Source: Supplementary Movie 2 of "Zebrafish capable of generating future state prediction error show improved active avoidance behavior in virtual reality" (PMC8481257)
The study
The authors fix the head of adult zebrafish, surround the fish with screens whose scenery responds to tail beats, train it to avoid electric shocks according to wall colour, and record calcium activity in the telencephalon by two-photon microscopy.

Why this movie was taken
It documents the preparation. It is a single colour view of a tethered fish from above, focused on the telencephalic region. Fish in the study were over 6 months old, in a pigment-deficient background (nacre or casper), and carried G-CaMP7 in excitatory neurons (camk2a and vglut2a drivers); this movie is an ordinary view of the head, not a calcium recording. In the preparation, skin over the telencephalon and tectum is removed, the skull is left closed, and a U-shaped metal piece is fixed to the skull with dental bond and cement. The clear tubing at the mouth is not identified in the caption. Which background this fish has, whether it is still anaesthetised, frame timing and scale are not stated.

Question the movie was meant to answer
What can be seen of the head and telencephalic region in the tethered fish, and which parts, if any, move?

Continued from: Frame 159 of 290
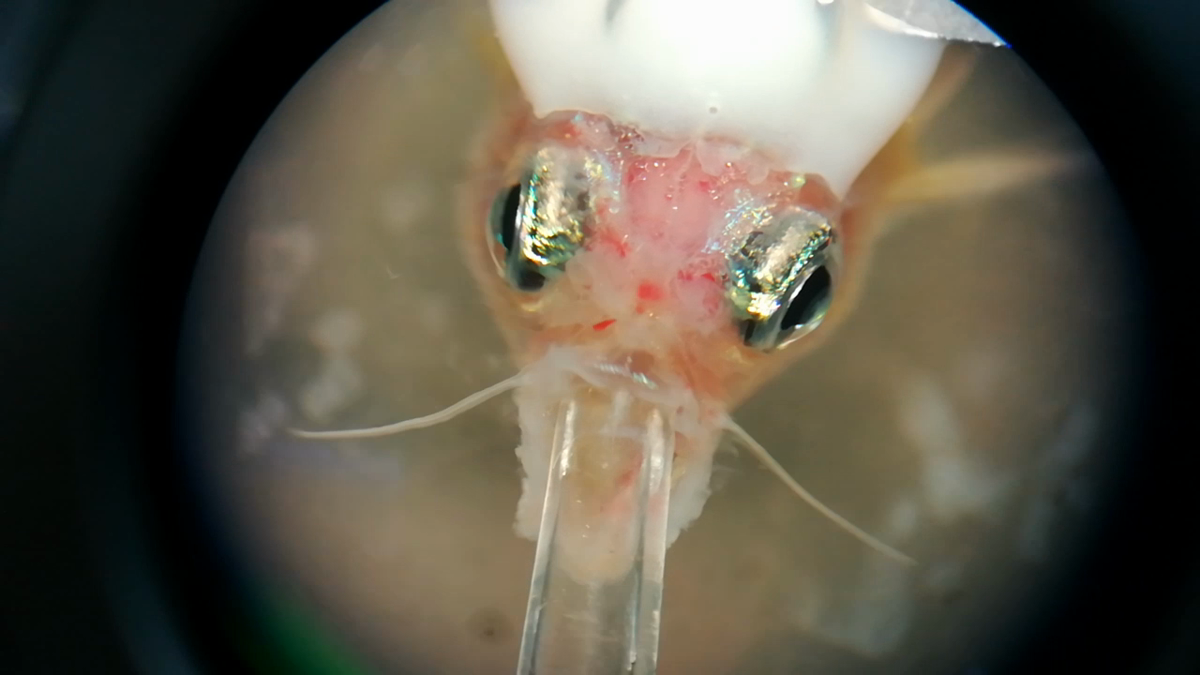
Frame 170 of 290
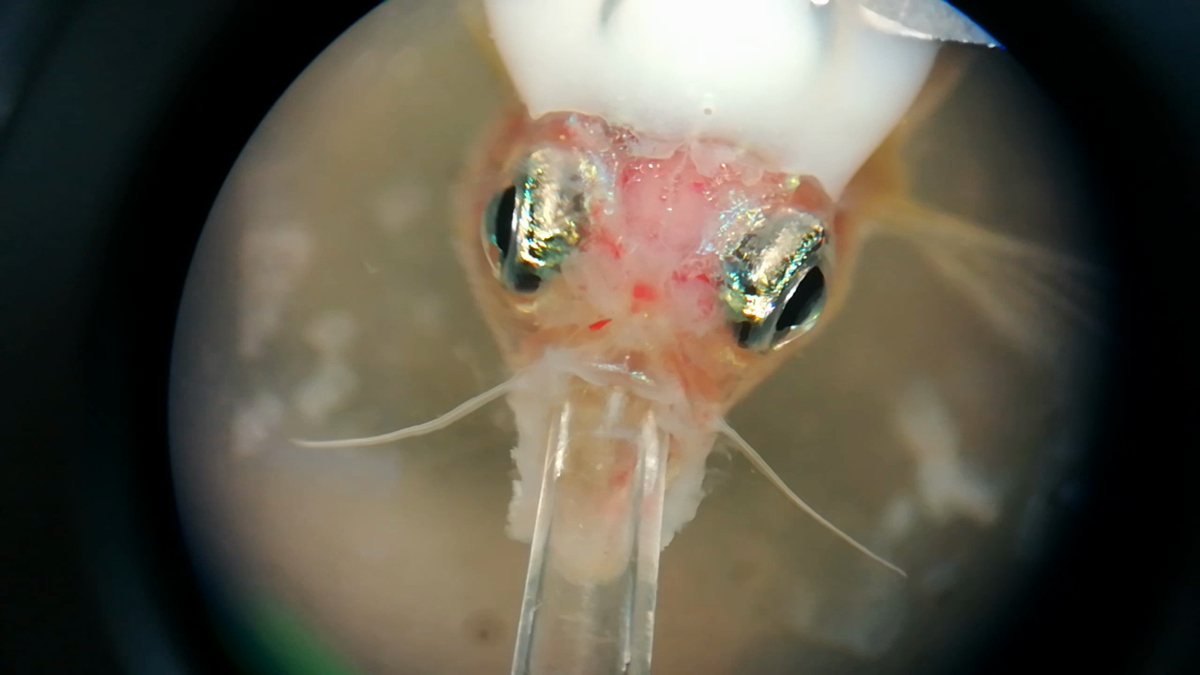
The fish now beats its pectoral fins in quick succession, instead of making single strokes separated by rests. The more visible fin goes from blade to forward fan almost at once, folds and swings back through a blur, is held only briefly, then sweeps forward and ends fanned again with its rays separated, eight to nine frames after the first fan. Coming straight after the previous stroke, this is probably a short rhythmic bout in which abductor and adductor motor pools alternate. Repetition makes isolated twitches less likely and favours wakeful motor drive, but light sedation is not excluded. The opposite fin shows more clearly beside the cement while this one is folded back, so the two may be out of phase, although most of it is hidden.

The cheeks and barbels spread and draw in through two full excursions and start a third, so breathing continues at its own pace.

The telencephalic skull roof stays aligned with the cement even during repeated beating; a slight shift carries the whole view and tubing with it. Both eyes drift slowly back by about 1.5° from their new position, much more slowly than they left, as expected if the holding drive decays after a saccade.

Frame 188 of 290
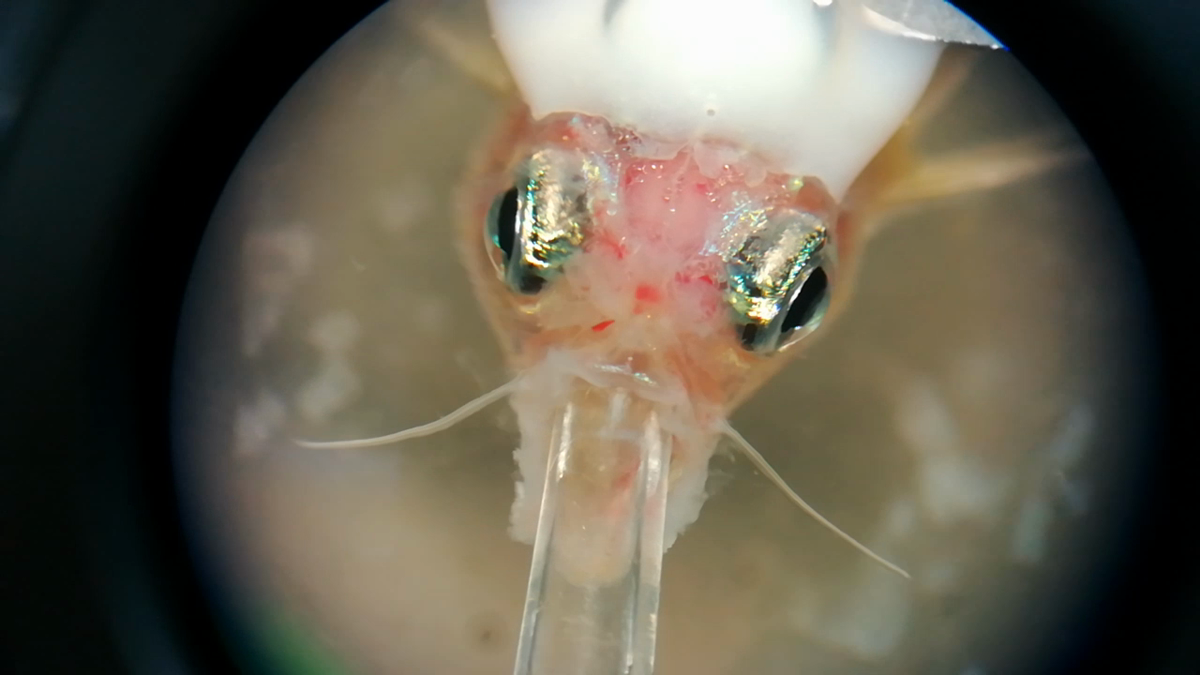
The fish's bout of fin beating continues for one more stroke and then pauses. The more visible pectoral fin folds from its fan to a blade and, without a rest, sweeps forward again, first narrow and then opening into a forked fan with rays showing, a little narrower than the one before. It folds to a blade and stays there for the last five or six frames, so rhythmic drive to the abductors has stopped for now. The opposite fin shows more clearly beside the cement at the end, perhaps from a small turn of its own.

Ventilation does not pause with the fins: the cheeks and barbels spread fully four times, evenly spaced. The first fan opens as the cheeks swell and the second while they are narrow, and a full swelling passes with the fin at rest. Breathing therefore neither sets nor triggers the strokes.

The skull roof over the telencephalon stays aligned with the cement, and its blood-coloured patches do not spread. Both eyes keep drifting slowly back, by another degree or two.

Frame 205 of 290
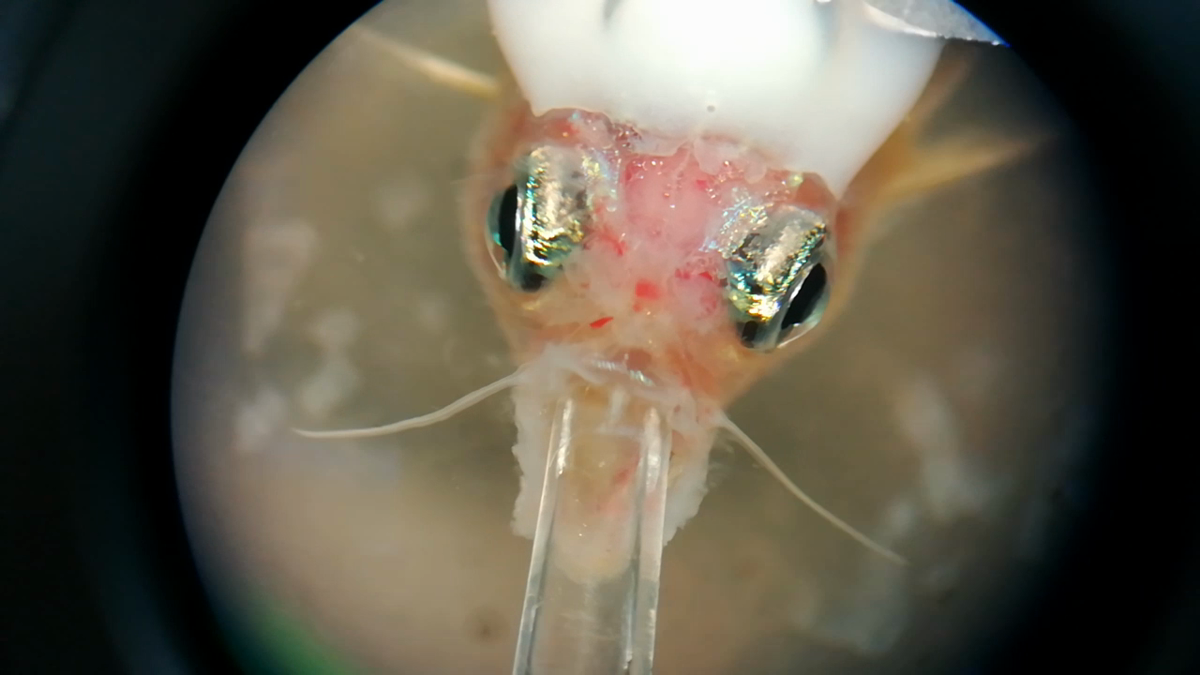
The fish resumes beating, with one small stroke followed by a full one. The more visible fin dips slightly forward and returns to a blade, then about ten frames later sweeps forward and opens into a broad fan with its rays separated, as wide as the earlier fans, before folding within three to four frames. The abductors can therefore be recruited weakly or fully from one stroke to the next. As this fin folds at the end, the opposite one swings out pale beside the cement about four frames after the full fan, again suggesting that both sides take part with a lag.

Ventilation continues through four full swellings of the cheeks, with the barbels following. The small dip spans a swelling and the narrowing after it, and the full fan opens as the cheeks begin to draw in. With other fans opening as the cheeks swell, no preferred breathing phase emerges.

The skull roof over the telencephalon and its blood-coloured patches stay aligned with the cement. Both eyes are nearly steady, still turned about 2° from where they lay before the saccade.

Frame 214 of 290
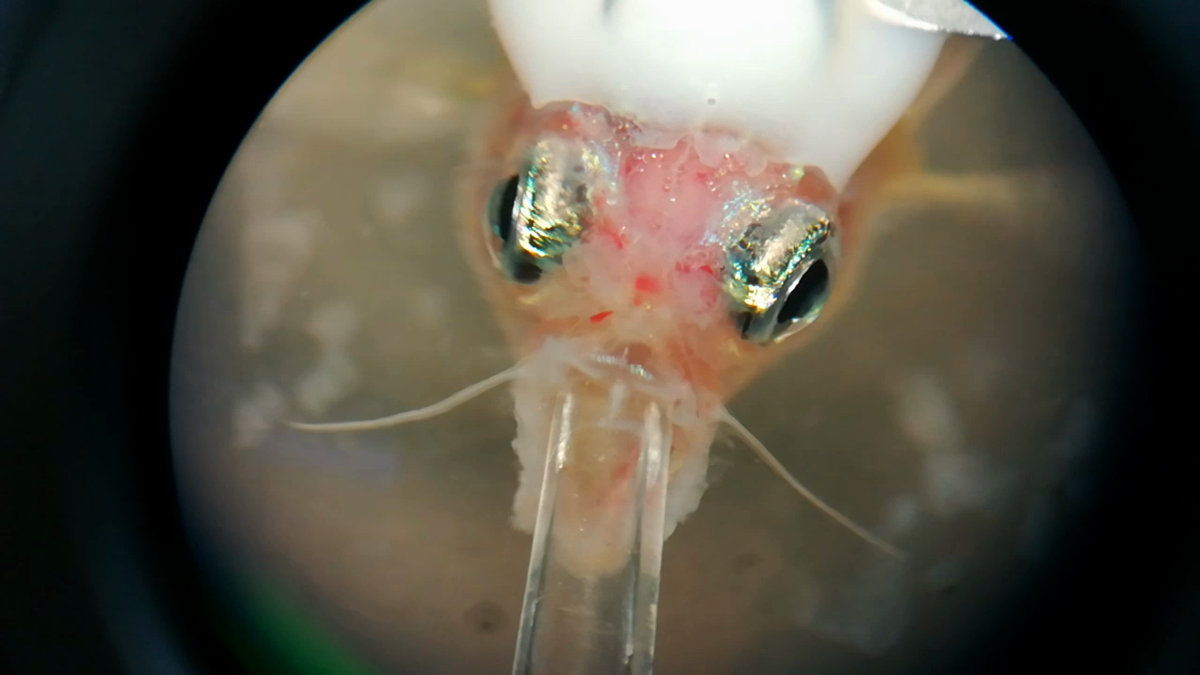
The fish makes a second conjugate saccade together with a full pectoral stroke on both sides. Within about two frames the eye on the visible fin's side again turns toward the nose and the other toward the tail, by about 4–6°, back to almost the same position as after the first saccade. The skull between them does not turn. The eyes had been drifting the other way, so this fast turn resets them. Both a spontaneous gaze shift and the fast phase of a reflex to moving scenery would look like this, and this view does not show what the fish sees.

The more visible fin stays a blade through the first swelling of the cheeks, sweeps forward as the eyes jump and opens into a rayed fan, then folds halfway back by the end. The opposite fin swings out bright beside the cement at the same time and then blurs, only a frame or two behind. A saccade and a two-sided stroke have now coincided twice, which favours shared drive, though the fins also beat without any saccade.

The cheeks swell twice at the usual spacing, with the barbels following. The skull roof over the telencephalon stays aligned with the cement, and its blood-coloured patches do not spread.

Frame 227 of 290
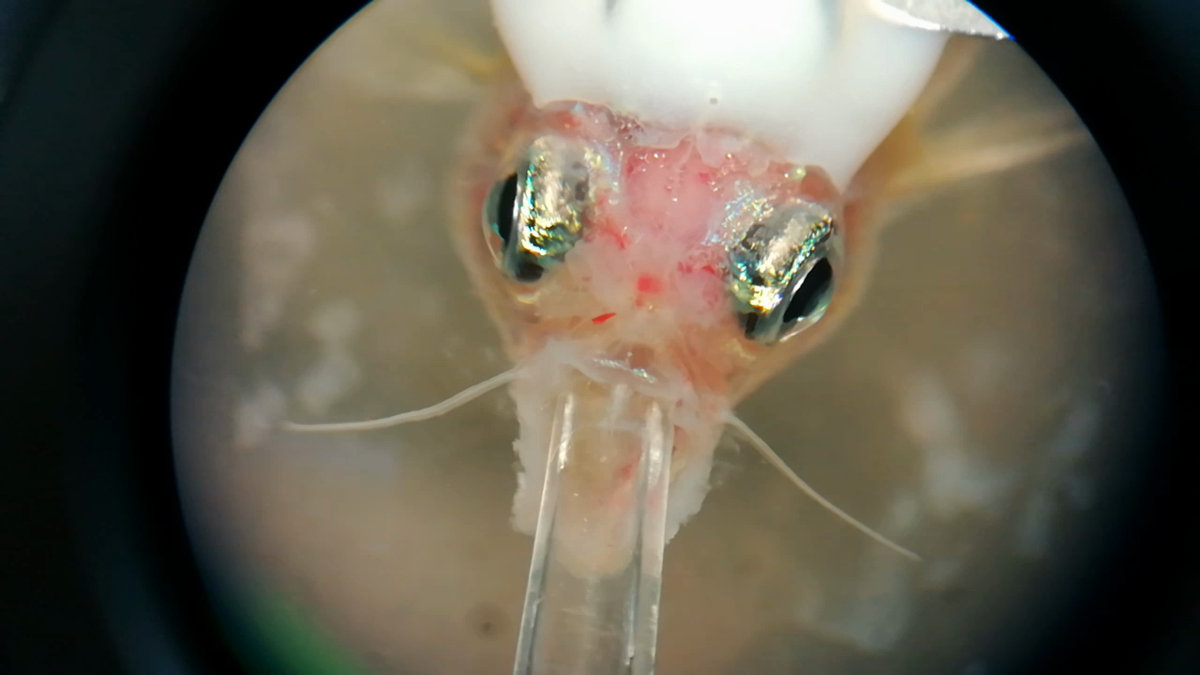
The fish makes another large pectoral stroke almost at once, only about six frames after the last fan. The more visible fin closes to a blade, broadens into a blur, then swings forward to about eye level, first narrow and then as a partly opened, forked fan. It closes and keeps moving until it is angled slightly behind the posture it held at rest before the bout. Passive recoil alone would be expected to stop at rest, so adductors probably pull it toward the body, although a shifted resting tone or water drag could contribute.

The opposite fin is hard to see during the forward sweep and reappears beside the cement as this one is drawn back. That again suggests an offset between sides, but most of its path is hidden.

The cheeks swell three times, with the barbels following. The fin reaches forward on the first swelling, and the other two bring no new stroke, so breathing and fin beats remain only loosely related. Both eyes drift slowly back by about 2°, as they did after the first saccade. The telencephalic skull roof stays aligned with the cement.

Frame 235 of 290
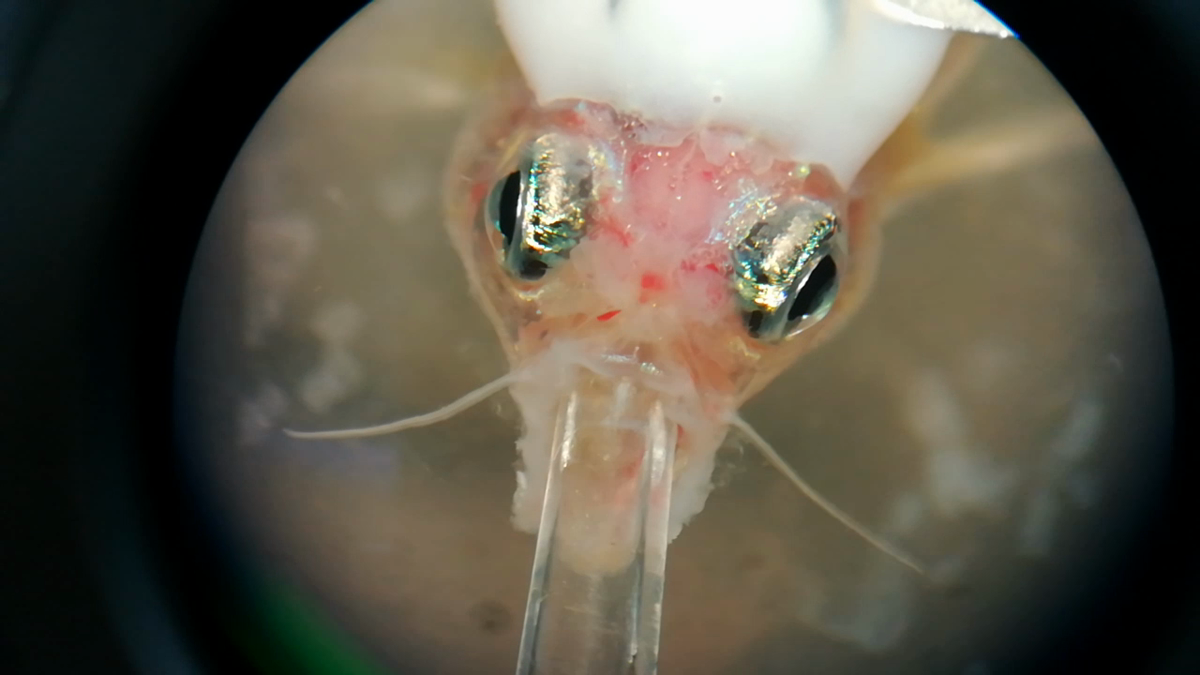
The fish makes another full pectoral stroke, and this one shows how the flexible fin loads against the water. The more visible fin rests as a blade, blurs forward, and within about three frames opens into a broad fan with its rays separated, so abductor drive is again strong. On the return, the rear edge leads back while the softer web trails on the headward side, then closes into a blade. That shape suggests that adductors pull the rays from their base while drag bends the membrane, although elastic recoil could also start the return.

The opposite fin is faint at full fan and flashes pale as this one folds, again consistent with a small lag between sides.

The cheeks swell twice, about four frames apart, much like earlier breaths. The fan coincides with the first peak, and the second brings no stroke, so breathing and fin beats remain only loosely related. The telencephalic skull roof stays aligned with the cement, and neither eye clearly rotates.

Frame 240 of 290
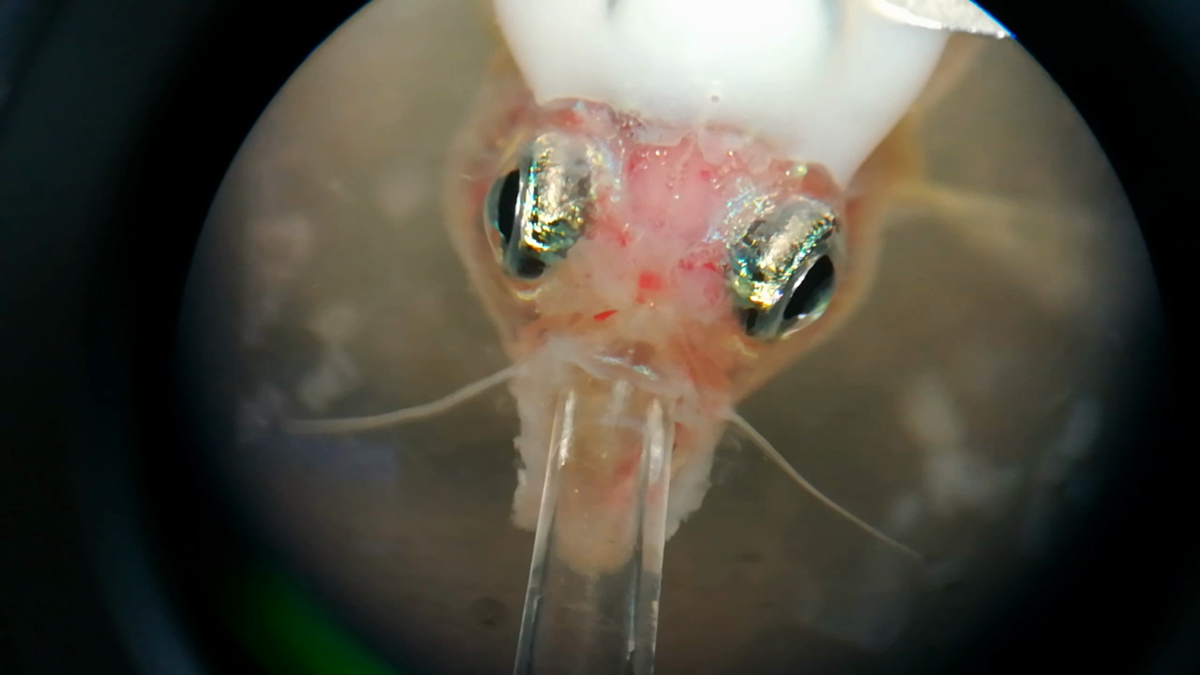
The fish launches another full pectoral stroke almost immediately after the last, and makes a small saccade with it. The more visible fin blurs forward from its blade for about two frames, then opens into a fan reaching toward eye level. It stays spread while its rear edge begins to move back, and the softer web lags toward the head. That repeats the previous return shape and supports drag bending a flexible membrane as the rays are pulled back, although this stroke is unfinished. The stronger beats are recurring in close succession, probably through alternating abductor and adductor drive. The opposite fin loses its pale outline as this one sweeps forward, again hinting at an offset between sides.

As the fan opens, both eyes turn about 2° within one frame, in the same direction as the two larger saccades: the eye on the visible fin's side toward the nose, the other toward the tail. This is the third saccade to accompany a fin stroke, although frequent strokes make some overlap likely by chance.

The cheeks and barbels draw in during the sweep and spread again while the fan is open. The telencephalic skull roof stays aligned with the cement.

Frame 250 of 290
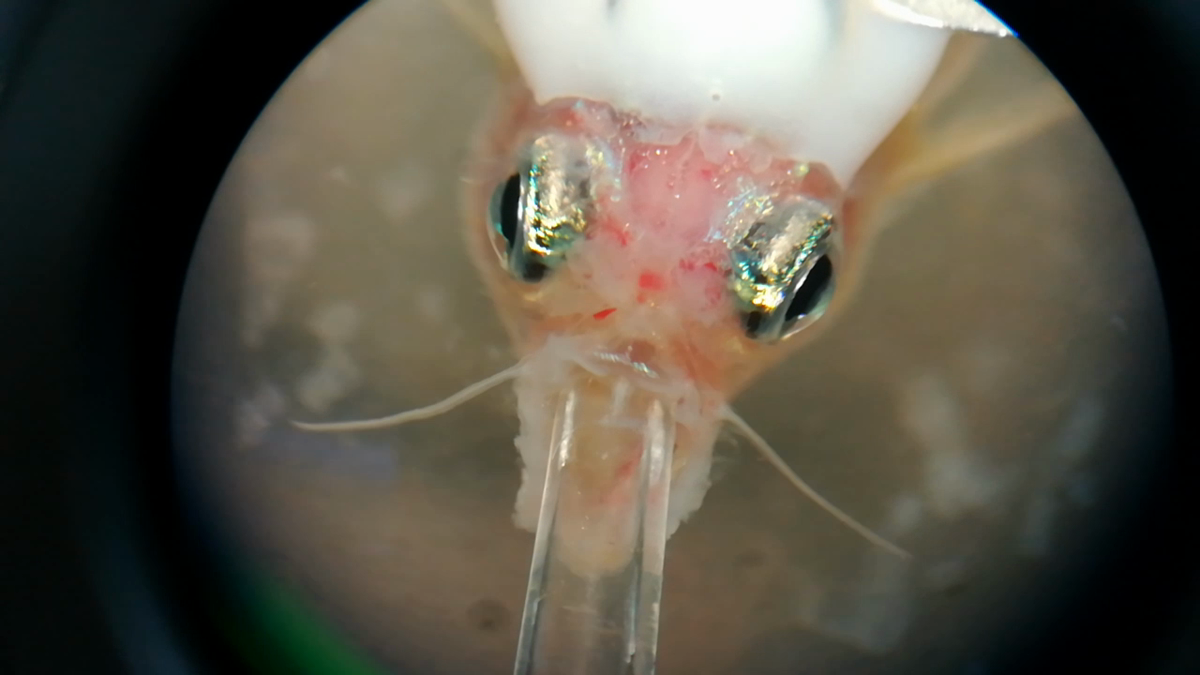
The fish finishes the stroke and then sweeps its fin backward without fanning it again. The more visible pectoral fin closes from its open fan to a blade within about two frames, pauses, and tilts forward while staying narrow. It then blurs and swings back to a sharply rearward angle by the end. Elastic recoil should stop near the resting posture, so this overshoot, like the earlier one, points to adductors pulling the fin toward the body, though a shifted resting tone is possible. Fanning the rays and swinging the fin base therefore look partly separable.

The opposite fin emerges beside the cement as this one swings back, again fitting two-sided drive with a lag.

The cheeks draw in and swell twice, about five frames apart, with the barbels following, and are narrowing again at the end. The breathing rhythm persists at nearly its earlier spacing. The telencephalic skull roof and its blood-coloured patches stay aligned with the cement. Both eyes drift slowly back by one to two degrees, undoing the small saccade.

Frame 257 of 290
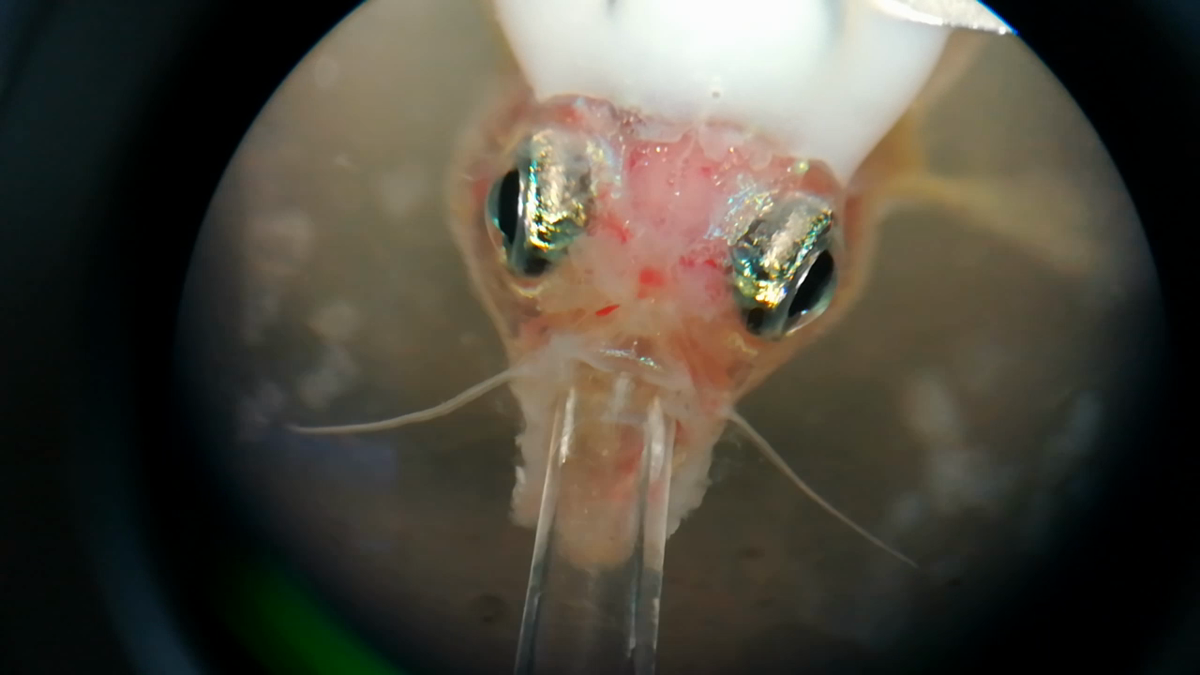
The fish swings its pectoral fins forward on both sides, then holds the more visible one forward instead of returning it at once. From its rearward blade, this fin blurs and within about three frames reaches eye level as a fan with separate rays. It stays forward for about four frames while the fan gradually narrows, and by the end it is a single webbed blade still angled toward the head. Some earlier fans closed and swung back within two frames, so abductors are probably keeping some tone before the adductors pull the fin back.

The opposite fin stands out as a pale streak beside the cement during the same forward sweep, then fades. The two sides therefore look nearly in step here, so the lag I inferred earlier is not fixed.

The cheeks swell twice, about four to five frames apart, with the barbels following. The fan coincides with the first peak, and breathing continues while the fin is held. The telencephalic skull roof stays aligned with the cement. Both eyes continue their slow drift back by about another degree.

